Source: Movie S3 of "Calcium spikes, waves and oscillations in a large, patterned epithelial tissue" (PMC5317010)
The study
The authors film calcium in Drosophila wing imaginal discs, mostly in culture outside the larva, to describe which calcium signals occur in a large epithelium. The disc is a sac with two layers: the columnar disc proper (pouch, folded hinge and notum) and the flat squamous peripodium.

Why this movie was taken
It is part of the basic description of calcium activity in different disc regions; the text cites it for the peripodium. The disc expresses the calcium sensor GCaMP5G ubiquitously (actin or tubulin GAL4 driver; which one is not stated here). Grey level is GCaMP fluorescence, brighter when calcium is higher. Single panel. The standard culture is Schneider's medium with insulin and 5% fly extract, at 23 °C, filmed with LED fluorescence and a CCD camera through a 20x objective; both layers may add to the image. The printed clock (mm:ss) runs from 00:00 to 30:15, about 5 s per frame. No scale bar. The frames carry no region labels, and the movie's own legend was not available.

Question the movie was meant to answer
Does calcium change in the peripodial layer over time, and if so, where and how?

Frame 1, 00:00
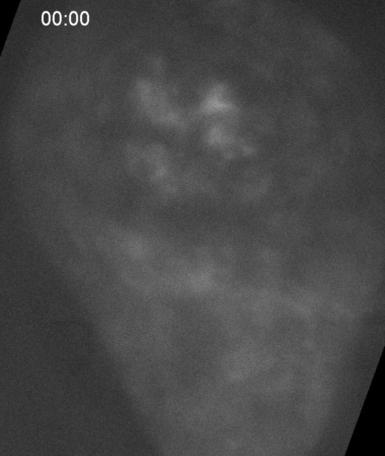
The wing disc is a closed epithelial sac in which the broad, rounded end is probably the pouch and the tapering end the notum, with the folded hinge between them. Over the columnar disc proper lies the peripodium, a sheet of very thin cells, each spread much wider than a columnar cell. In epithelial cells generally, cytosolic calcium is kept low by pumps such as SERCA, which load the ER. When a stimulus raises IP3, ER channels release calcium within seconds, and the pumps then clear it. In other work on wing discs, gap junctions pass the signal between neighbours, and fly extract in the medium promotes such activity. The movie asks whether peripodial cells also do this.

At the start most of the tissue is at a low, even GCaMP level, so most cells are probably near resting calcium. Several irregular patches over the pouch region are brighter, two of them clearly, suggesting that small groups of cells, or single wide squamous cells, have raised calcium. Their blurred edges leave the layer undecided. The weaker brightness toward the hinge and notum could simply be stacked, folded tissue contributing more sensor. Only time will separate calcium transients from fixed differences in thickness or expression.

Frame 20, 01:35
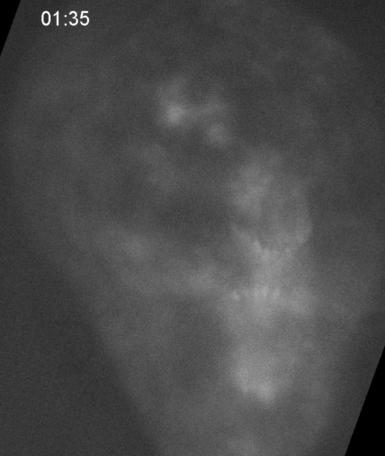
A calcium wave has started in the hinge and is spreading from cell to cell toward both the pouch and the notum. A few cells beside the hinge–notum fold rise by about 00:30, a second hinge group joins them by 00:50 and is sharply bounded by 01:05, and by 01:35 a continuous band runs from the lower pouch into the notum. Expansion with the first cells still raised fits ER release relayed by IP3 or calcium through gap junctions, though that is inference. A second patch at the lateral hinge margin rises at 00:55, peaks at 01:00 and is gone by 01:15, so calcium can also rise and clear within about 20 s without spreading far.

The pouch patches change more slowly: one cluster dims while its neighbour becomes more compact, so they are at least partly calcium signals rather than fixed differences in thickness.

The band crosses the hinge with clear outer borders, as a sheet of wide peripodial cells might, but the row of fine spots along the fold could be columnar hinge cells. The layer remains unresolved.

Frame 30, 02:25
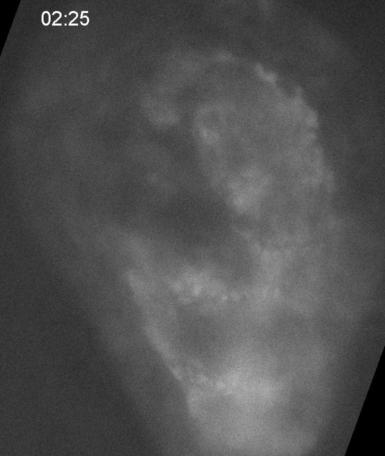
The calcium wave recruits more cells in both directions, then slows at its pouch front. From 01:45 to 02:00 it climbs one side of the pouch as a rounded lobe, but after 02:10 its far edge barely advances and becomes scalloped. That fits a relay weakening cell by cell, perhaps as IP3 is diluted or the cells ahead are less excitable. The other half of the pouch stays low beyond a fairly steady inner border.

In the notum the band reaches the edge of view by 01:45, then spreads sideways. Hinge and notum cells light up by 02:00, and by 02:10 a narrow front joins them and moves toward the disc margin. The area behind it is dimmer, so these cells either recover quickly or respond weakly. The first hinge cells have partly dimmed, probably through calcium clearance.

The brightest pouch patch fades by 02:00, confirming it was a transient. A front crossing pouch, hinge and notum favours the peripodium, but fine spots along the folds leave a columnar contribution possible.

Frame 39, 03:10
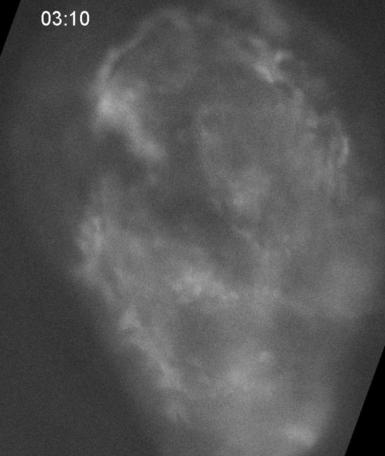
The calcium wave curls around the distal pouch into the half that had stayed low, so the slowing I described was a pause at part of the front, not its end. Its edge there is a faint sheet, which by 03:10 carries a thin bright rim along the pouch edge. Close to where the sheet arrives, a second, blurred signal appears: from 02:40 to 02:50 pouch cells beside one of the early patches form an elongated bright group, which becomes the strongest signal by 03:10. This group expands toward the pouch edge at only about half the speed of the earlier sheet. Its blur and pace resemble the early pouch patches, so it may be another layer responding rather than part of the wave. The steady inner border still does not advance; cells there may be poorly coupled or less excitable, so the wave goes around them.

Hinge and notum cells also relay the signal toward the near margin. At 02:50 a small spot lights up ahead of this front, then dims as neighbours join it by 03:00. It could be a separate initiation, or a cell reached through an unseen or extracellular route.

On the opposite side the scalloped edge breaks into fine curved strands, perhaps thin peripodial cells or folds near the margin. The notum band dims, consistent with calcium clearance. The sheet's continuity across regions still favours the peripodium, without proving it.

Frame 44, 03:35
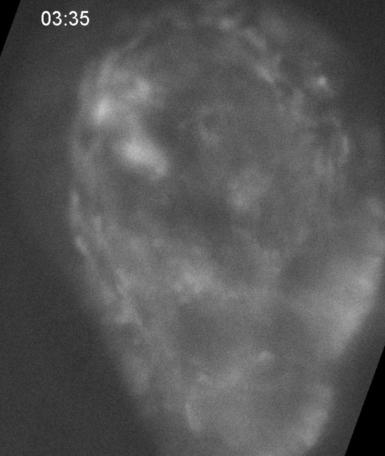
The two arms of the calcium wave, one from the distal pouch and one from the hinge, join along the pouch margin. By 03:20 a thin strand of raised cells bridges the quiet gap between them, and neither arm visibly passes beyond the other. This could reflect the refractory state of recently activated cells, as in other calcium waves. The hinge and notum front below also reaches the disc edge, where it breaks into fine streaks, probably flat cells seen edge-on as the sac curves.

On the opposite side, lateral hinge cells form a broad patch that extends to the margin by 03:25 and keeps brightening to 03:35, so the wave is still recruiting tissue there. Its smooth, sheet-like spread suits squamous peripodium, though blurred columnar folds could look similar.

In the pouch, the blurred elongated group resolves into separate clusters, the inner one still rising, while the thin distal rim dims. Cells beyond the steady inner border, which had stayed low, start to rise weakly from about 03:20, earlier on the side facing the joined arms than next to the border. So they can be recruited, but late and from the far side, which again suggests weak coupling or low excitability at the border itself.

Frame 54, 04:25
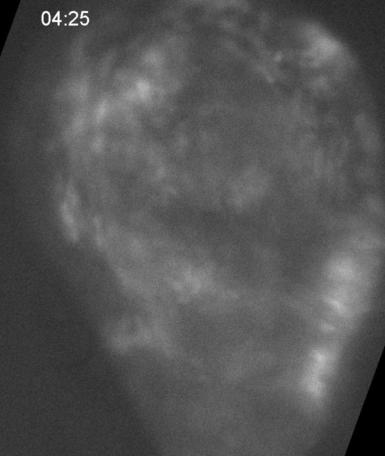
The calcium wave is now leaving the face of the disc and running along its margins, as cells recruited earlier return toward rest. At the lateral hinge, the broad patch withdraws from its inner side and condenses into a strip along the edge, which extends toward the notum. A separate notum patch shifts the opposite way, and at 04:15 to 04:20 the two join into one continuous strip, with a dimmer neck between them by 04:25. Behind them hinge and notum are dim, consistent with calcium clearance following the relay.

Other margin cells join in. Beyond the scalloped pouch edge, a patch rises from about 03:50 and is strong by 04:15. On the opposite hinge margin, a group peaks near 04:10, then fades. The inner pouch cluster stays high until 04:00 but is largely gone by 04:25, while streaks appear farther out along that edge. The weakly recruited pouch cells beyond the old inner border peak near 04:15.

This outward passage suits a continuous outer sheet, the peripodium, curving around the sac, though margin or columnar cells could also carry it. The faint hinge patches are still well above their level before the wave reached them, so whatever fixed thickness they have, raised calcium is adding to it.

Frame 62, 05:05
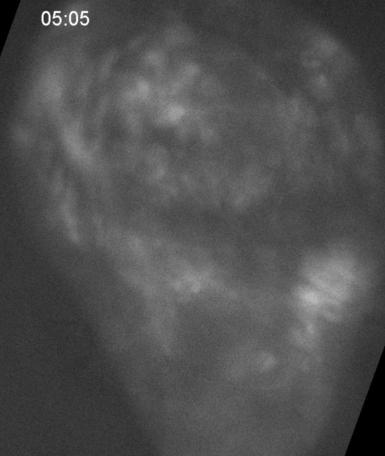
The calcium wave no longer simply leaves the disc face: at the lateral hinge it turns back inward. The margin strip breaks up again after 04:30 as its notum part fades, while the hinge part loses its extension along the pouch edge and, mainly after 04:50, broadens toward the disc centre. The inward move recruits hinge cells that had been only weakly raised before, while those nearer the margin had dimmed just slightly since 03:35, so it does not require recovery from refractoriness. The broadening could be a delayed relay in the same sheet or a different layer responding. Fine parallel striations in the patch resemble hinge folds, which makes a columnar contribution more plausible.

In the notum, a small group rises by 05:00, apart from the hinge patch, and weakens by 05:05; it may be a local spike or reached by an unseen route.

On the opposite side of the pouch, activity splits. Blurred cells farther in rise from about 04:45 and remain high, while the streaks outside spread toward the margin. The distal margin patch and opposite hinge margin decline, consistent with calcium clearance.

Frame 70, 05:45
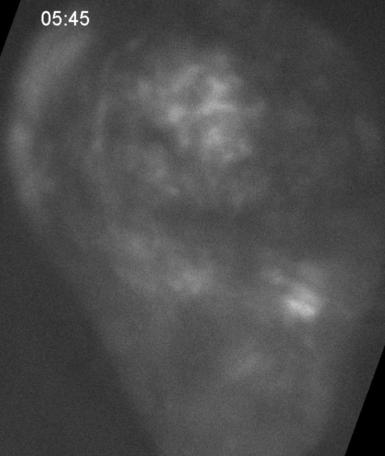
A second calcium front now advances into the central pouch. The cells that rose around 04:45 stay high while neighbours toward the pouch centre join: an arc brightens by 05:10 and peaks near 05:20, a group just proximal to it follows by 05:25, and by 05:45 more cells have joined farther in. The stepwise recruitment fits a cell-to-cell relay with little clearance behind the front, perhaps from sustained IP3. The coarse mesh could be wide squamous cells or groups of columnar cells.

Near the opposite margin the outward arm continues: the inner streaks fade by about 05:25 as cells at the disc edge form a smooth, curved band, as a peripodial sheet curving around the sac might. The lateral hinge patch clears from its outer side and shrinks to a compact inner group, with a weak extension toward the disc centre.

The small notum group recovers around 05:20 and fades by 05:45, so it was not finished at 05:05. The distal margin patch on the lateral hinge side nearly clears.

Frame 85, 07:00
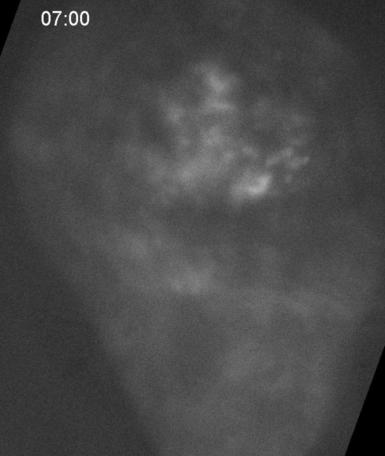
The second calcium front keeps crossing the pouch toward the lateral hinge side, more slowly than the first wave and now with recovery behind it. At its leading edge, a small group at 06:00 gives way to a spot farther on by 06:20, then to a compact, strongly raised group by 06:50, while a fine strand beyond it becomes a chain of spots by 07:00. Such stepwise recruitment still fits a gap-junction relay. Cells where this front began dim after about 06:35, and the central core is weaker by 07:00, so the little clearance I noted earlier was delayed clearance.

Activity stays inside the proximal pouch border and does not enter the hinge, unlike the first wave. With spots this fine, that makes a columnar contribution more plausible, though small parts of squamous cells could look similar.

Elsewhere, the lateral hinge and notum groups fade by 06:20 and the opposite margin band by about 06:35. The two faint hinge patches remain visible but lose much of the brightness they gained with the first wave, later than the notum did. They therefore combine a standing difference in thickness or expression with calcium that clears slowly.

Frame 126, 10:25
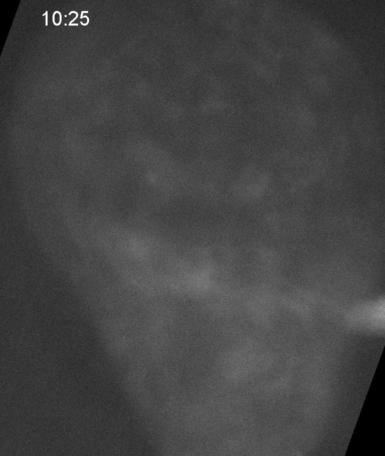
The second pouch wave dies out and the tissue returns to rest, interrupted only by brief flashes at the lateral hinge margin. The leading cells gather into one cluster by 07:35 but recruit almost nothing beyond it, so the relay stops inside the pouch. Patchy recovery follows. By 08:10 raised cells remain mainly near the proximal pouch border and in a central group, and by 09:15 nearly all have cleared, consistent with SERCA refilling the ER as IP3 falls. A tiny distal group, dim at 08:10, is raised at 08:40 and gone by 09:15, probably a local spike.

From 09:15 to 09:50 little changes. The faint hinge patches and two weak proximal pouch patches persist, suggesting differences in thickness or expression.

Cells at the lateral hinge margin flash from 07:10 to 07:25, with two peaks, and again at 10:25, at the place that flashed near 01:00. Each time the signal goes from baseline to full strength in about 5 s and recruits no visible neighbours. That is far quicker than the rises in the disc waves. Because it runs out of view, it could be a small excitable group of margin cells, or tissue attached to the disc there.

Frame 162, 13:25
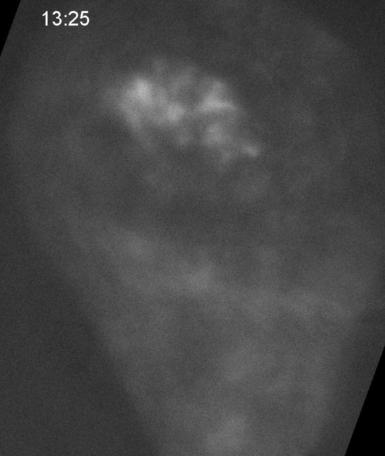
Central pouch cells start a third calcium wave after about two quiet minutes, again inside the pouch. Weakly raised cells appear at 12:25, two strong clusters flank them by 12:55, and by 13:25 new cells on nearly all sides form a coarse mesh, reaching furthest toward the two lateral sides. Both early clusters remain partly raised, so spread outpaces clearance, as in a gap-junction relay with lasting IP3. The wave crosses territory active around 05:45 to 07:00, so cells there have apparently regained excitability. Bright cores and gaps could reflect uneven responses in columnar cells or wide squamous cells.

The lateral hinge margin flash is gone by 10:35, about 10 s after it appeared, without invading the disc face, so it gives no test of layer. At 11:25 a small lateral pouch group is briefly raised. A spot on the hinge fold peaks at 11:20 and is gone within about 20 s; it sits beside one of the faint hinge patches, which itself barely changes, so that patch still looks largely fixed at rest. A separate notum group, near the edge of view, is raised by 13:25.

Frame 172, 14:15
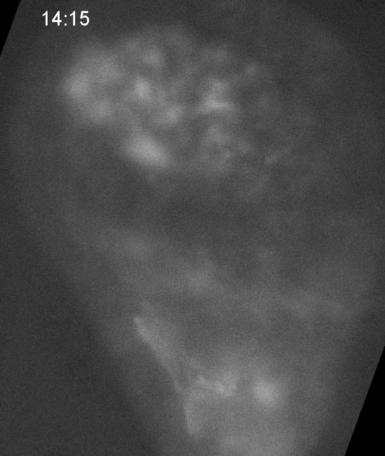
Two calcium waves now run at once, one in the pouch and a new one in the notum, and the hinge between them stays at baseline, so they probably arose independently. The pouch wave becomes lopsided. On one lateral side, cells join steadily into a broad, smooth patch that is still advancing at 14:15, and a group near the proximal pouch border becomes strongly raised from about 14:00. On the other side only small, weak spots appear farther out and soon dim, so the relay is probably failing there. The early central clusters dim but stay raised, indicating slow clearance.

The notum group seen at 13:25 fades by 13:40, then cells near there rise again by 13:50. By 14:00 the signal reaches toward the hinge along a thin, sharp line, and by 14:15 two bright groups have formed beside it. The line could be a fold or the border of flat peripodial cells; its sharpness, against the blurred pouch patches, suggests the two signals lie at different depths.

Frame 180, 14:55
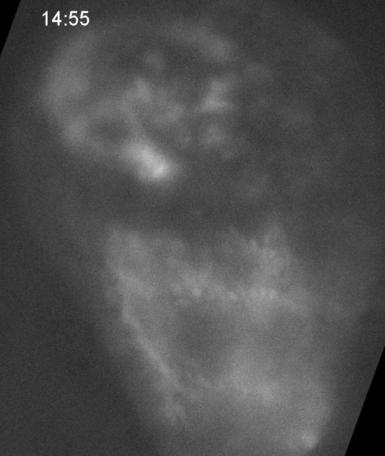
The notum calcium wave invades the hinge within about 40 s, while the pouch wave expands outward more slowly as an incomplete ring. The two notum groups merge by 14:20, and the signal then climbs one side of the hinge. Hinge cells along the fold join by 14:35 and a group on the other side by 14:40; by 14:50 that group forms an angular, straight-sided patch toward the pouch. Such borders suit whole wide peripodial cells switching on, but the fine spots along the fold, as in the first wave, keep columnar hinge cells possible. A patch between notum and hinge stays dimmer, so recruitment goes around it.

In the pouch, cells behind the front recover, leaving a lateral crescent, a distal arc and fading central clusters, while the group at the proximal border strengthens. The opposite side fades, supporting a failed relay there.

The hinge is no longer at baseline, but a quiet strip still separates the waves, supporting independent origins. Their different speeds and textures hint at different layers.

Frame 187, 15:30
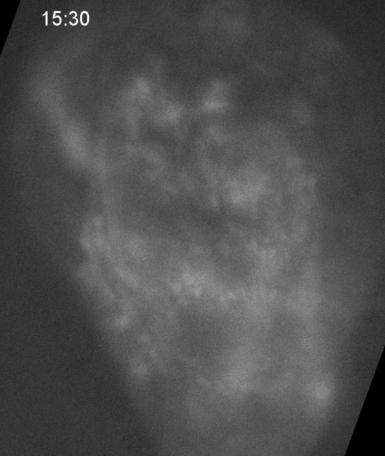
The hinge calcium wave crosses the quiet strip and runs into the pouch as a faint, continuous sheet, probably in the peripodium. It bulges forward on one side at 15:05 and bridges to the pouch on the other by 15:10. By 15:30 a rounded front with a sharp outer edge reaches the mid-pouch.

There it meets cells of the pouch wave without merging with them: the blurred central clusters keep their places and fade only slowly. The strong group at the proximal border falls within about 10 s, yet the sheet covers that same area by about 15:10, with no sign of refractoriness. This is the best evidence so far for two layers, with the slow pouch wave probably columnar, although focus alone cannot prove it.

The pouch's lateral crescent narrows into a streak along the edge. Hinge and notum cells relay calcium outward past the sharp line, forming beaded streaks at the margin by 15:20, while the line itself fades. On the opposite notum margin, a raised spot shifts toward the hinge.

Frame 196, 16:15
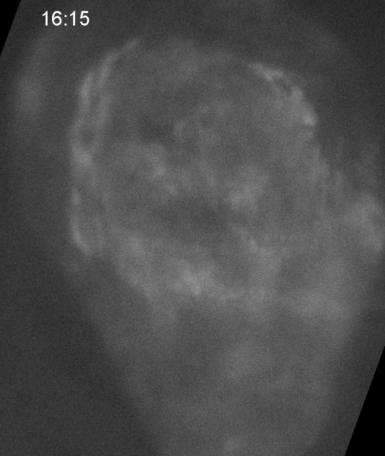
The calcium sheet overruns the rest of the pouch in about 40 s, while the slower pouch wave dies out beneath or within it. The front advances first on one side, as a smooth dome, and a thin strand of cells climbs the opposite pouch edge. The notch between them narrows after 15:50 and is filled by 16:10, so the whole pouch face is now weakly and fairly evenly raised. The blurred distal clusters keep their places as the front reaches them, then mostly fade by 16:00. This strengthens the case for a fast peripodial sheet over a slower, probably columnar, wave.

At the pouch rim, the signal sharpens into linked strands on one side and a bright edge with dark gaps on the other. These may be flat or margin cells seen edge-on, which would add to their brightness, with some cells unrecruited. A lateral hinge patch also strengthens from 16:00.

Notum and the beaded margin streaks dim, consistent with clearance behind the wave. The lateral streak of the pouch wave fades, and from about 16:00 a blurred patch rises farther out on that side, at the disc edge. The sharp strands are still well inside it, so it is more likely the slow wave's outward arm, or a separate response, than the sheet arriving.

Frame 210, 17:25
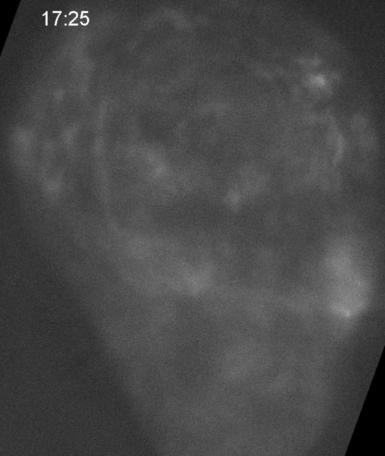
The fast calcium sheet begins to clear from the pouch and continues outward as a belt of active cells, repeating the course of the first wave after its pass over the disc face. The pouch loses about half of its extra signal between 16:15 and 17:25, a gradual decline consistent with pump-driven clearance. On one side, the linked strands at the pouch rim move outward from 16:40 and by 17:25 have broken into separate spots near the disc margin, where the blurred edge patch has already peaked. On the other, the bright rim also advances and ends as a small, strongly raised group by 17:15. The strands I suggested were brightened by edge-on cells therefore also mark a travelling front.

At the lateral hinge, the raised patch extends along the margin toward the notum by 16:50, then condenses and stays high. A patch at the same margin did this near 04:25, so the route probably follows tissue continuity, as a peripodium curving around the sac would allow.

Two blurred central pouch patches stand out above the fading sheet, so they probably belong to another layer or differ in thickness. At 17:25 a small spot rises beside one, too new to interpret.

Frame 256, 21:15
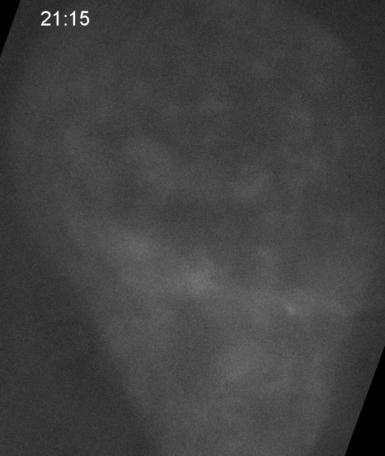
The fast calcium wave finishes at the disc margins, and nearly all the tissue then rests for about two minutes, so clearance has caught up with release. On one lateral edge of the pouch, the raised group moves outward by 18:05, becomes a smooth, strong oval at the disc margin by 18:40 and fades by 20:00. The spots on the opposite margin are mostly gone by 18:05. This outward finish again suits a peripodial sheet curving around the sac.

The lateral hinge patch instead shrinks inward to a compact, striated group by 18:05 and clears by 18:40. The first wave ended similarly here near 05:45, and the striations keep a columnar fold contribution possible.

One blurred central pouch patch stays raised until 18:40 and is much weaker by 19:20, so it was partly a slow calcium signal. A small hinge spot at 18:40 recruits no neighbours. At 21:15 another appears along the hinge fold, perhaps a new initiation or just a local spike.

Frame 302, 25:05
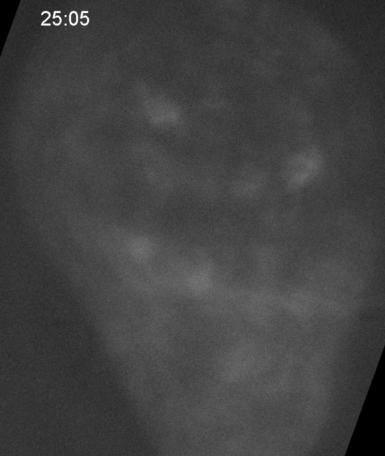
Pouch cells run another slow calcium wave while the hinge and notum mostly rest. One distal-central group and two smaller spots rise by 22:30, from a pouch that was quiet at 21:55. By 23:10 they form a coarse mesh. A separate lateral group appears at 23:00 and is nearly gone by 23:20, so it looks like a local spike that the wave had not yet reached. Cells then join toward both lateral sides, one side as a broad patch and the other as a thin arc that breaks into clusters by 24:25, including a strong one near the proximal border. A patchy gap-junction relay could do this. Most cells clear by 25:05, leaving one earlier group and one farther out.

Like the earlier slow waves, this one does not enter the hinge, and no continuous sheet follows, which supports a columnar source. The peripodium probably stays largely quiet, so the two layers can apparently signal independently.

The hinge-fold spot at 21:15 was a local spike, gone by 21:55. A short lateral hinge streak lasts longer, from about 23:55 to 25:00, and the lateral hinge margin flashes at 24:35 to 24:40, as it did at 10:25. The faint hinge patch that brightened at 18:40 does so modestly again near 23:30 and 25:00, so it is partly a calcium signal.

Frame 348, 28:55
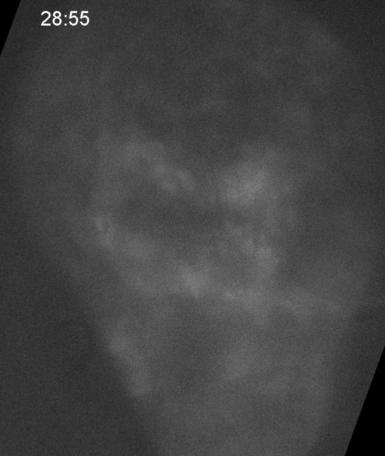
Notum cells start a third fast calcium wave, which passes through the hinge into the pouch. The slow pouch wave has cleared by 25:45. A diffuse notum signal near the edge of view is stronger at 26:20, a group closer to the hinge is raised by 26:50, and after a pause of about half a minute a thin lateral line and the first hinge cells follow at 27:10 to 27:30. By 28:15 the line is sharper and cells on both sides of the hinge are active; by 28:55 two lobes reach mid-pouch with a notch between them, while notum and hinge dim, consistent with clearance.

This repeats the notum-to-pouch route of about 13 minutes earlier, but the wave is weaker and somewhat slower: it raises hinge calcium signal by about two thirds as much and takes roughly 75 s rather than 60 s from hinge to mid-pouch. A sheet does follow the slow wave after all, but it starts in the notum once the pouch is quiet, so independent signalling in a probable peripodial layer still fits. The lobes are patchy, however, and the dim area behind them could be recovered or bypassed cells.

The lateral hinge margin flashes again at 26:20 and is back at baseline by 26:30, without visible spread.

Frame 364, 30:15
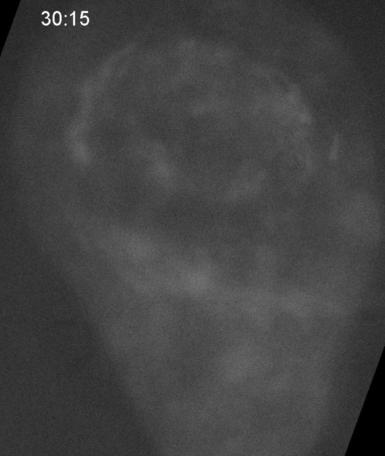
The fast calcium wave sweeps the rest of the pouch and reaches its rim, as the two earlier ones did. From 29:10 a narrow tongue advances between the lobes and a thin strand of cells climbs one pouch edge. The other side fills as a smooth sheet, which by 29:35 surrounds a dim gap of cells not yet recruited, or skipped. By 29:50 the sheet nears the distal edge; by 30:15 it is clearing, leaving rim segments on both sides and a streak beyond one. A margin patch there is just rising, perhaps the start of the usual outward finish.

Two blurred proximal pouch patches stay in place and outlast the sheet, so some patchiness I gave to its lobes probably came from another layer. The lateral hinge margin flashes from 29:40 to 29:50 and is back at baseline by about 29:55.

Three fast waves cross the hinge into the pouch, one starting in the hinge and two in the notum, whereas the slower pouch waves never enter the hinge. This suggests that peripodial calcium does change, as recurrent relayed waves, though focus alone cannot prove the layer.

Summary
The wing disc is a two-layered sac whose epithelial cells raise calcium in relayed waves. Elsewhere this depends on IP3-receptor release, SERCA and the gap-junction protein Inx2 (PMC4980486); none of these was tested here.

Two main patterns recurred. Fast, sheet-like waves crossed regional borders. The first began in the hinge at 00:30–00:50, spread to notum and pouch, and ran along the margins from about 03:50. The second appeared in the notum around 13:45, crossed the hinge by 14:50, covered the pouch by 16:10 and ended at the margins by about 19:20. The third was visible in the notum by 26:00 and reached the pouch rim by 30:15; it was weaker and slower.

Slower, blurred, coarse-meshed signals spread within the pouch at roughly a third to a half of the speed of the first two sheets and never entered the hinge. Patches present at the start fade by about 02:00; a group beside one of them rises at 02:40 and moves outward, and from 04:45 activity turns back across the central pouch until about 09:00. Further waves run at 12:25–16:00 and 22:25–25:15. Toward one side, blurred activity also reached the disc edge (05:25–06:20 and 16:00–17:00). Most cells rested between episodes. Brief flashes also occurred at the lateral hinge margin.

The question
Partly answered. Peripodial calcium probably changes as recurrent waves, about 13–14 minutes apart when timed at the hinge, that enter the pouch through the hinge, cross its face and end around its rim and margins. The best evidence is 15:05–16:15, when a smooth sheet crosses the pouch while blurred pouch clusters keep their places and fade on their own schedule; 16:15 shows the even sheet with sharp rim strands. The pass at 28:55–30:15 repeats this, and 04:25 shows outward passage to the margins. By contrast, 13:25 shows pouch activity without a sheet. Movie S4 of the same paper supports this reading: its legend says waves starting in the pouch do not cross the dorsal hinge folds, and assigns a smooth wave that spreads in from the disc edge to the peripodium. That was a young disc, focused differently. Here the layer is inferred from sharpness, speed and continuity. No optical section or layer marker separates peripodium from columnar cells, and folded hinge cells may contribute.

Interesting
First, the same pouch cells seem to fire repeatedly. The cluster patterns at 00:00 and 13:25 match well (correlation 0.66, at most 0.38 when one is displaced), as do those at 06:00 and 23:10. The match with the resting image is weak (0.2–0.3), so uneven sensor or thickness explains little of it. These cells may be more excitable or better coupled; modelling of wing discs proposes such initiator cells (PMC8601605). I am confident of the match, less of the cause. Single-cell tracking with a stable reference fluorophore would test it, as would mosaic IP3-receptor knockdown.

Second, the fast sheet crosses active or recently active pouch areas without visible delay, so the layers may lack shared refractoriness. Yet the slow group at 02:40 rises close to where the sheet arrives, so one layer may sometimes trigger the other. Moderately sure of the first, unsure of the second. Confocal imaging with a different calcium sensor in each layer would test both, together with layer-specific innexin knockdown.

Third, one spot at the lateral hinge margin flashes at about 01:00, 07:10, 10:25, 24:40, 26:20 and 29:40. Most flashes are at or near full strength within 5–10 s; all are over in about 10–25 s and recruit no visible neighbours, while the disc waves last minutes. The recurrence is clear. It could be a small excitable group or attached tissue such as nerve or muscle, since it runs out of view. A wider field with tissue markers, and trimming the margin, would distinguish these.

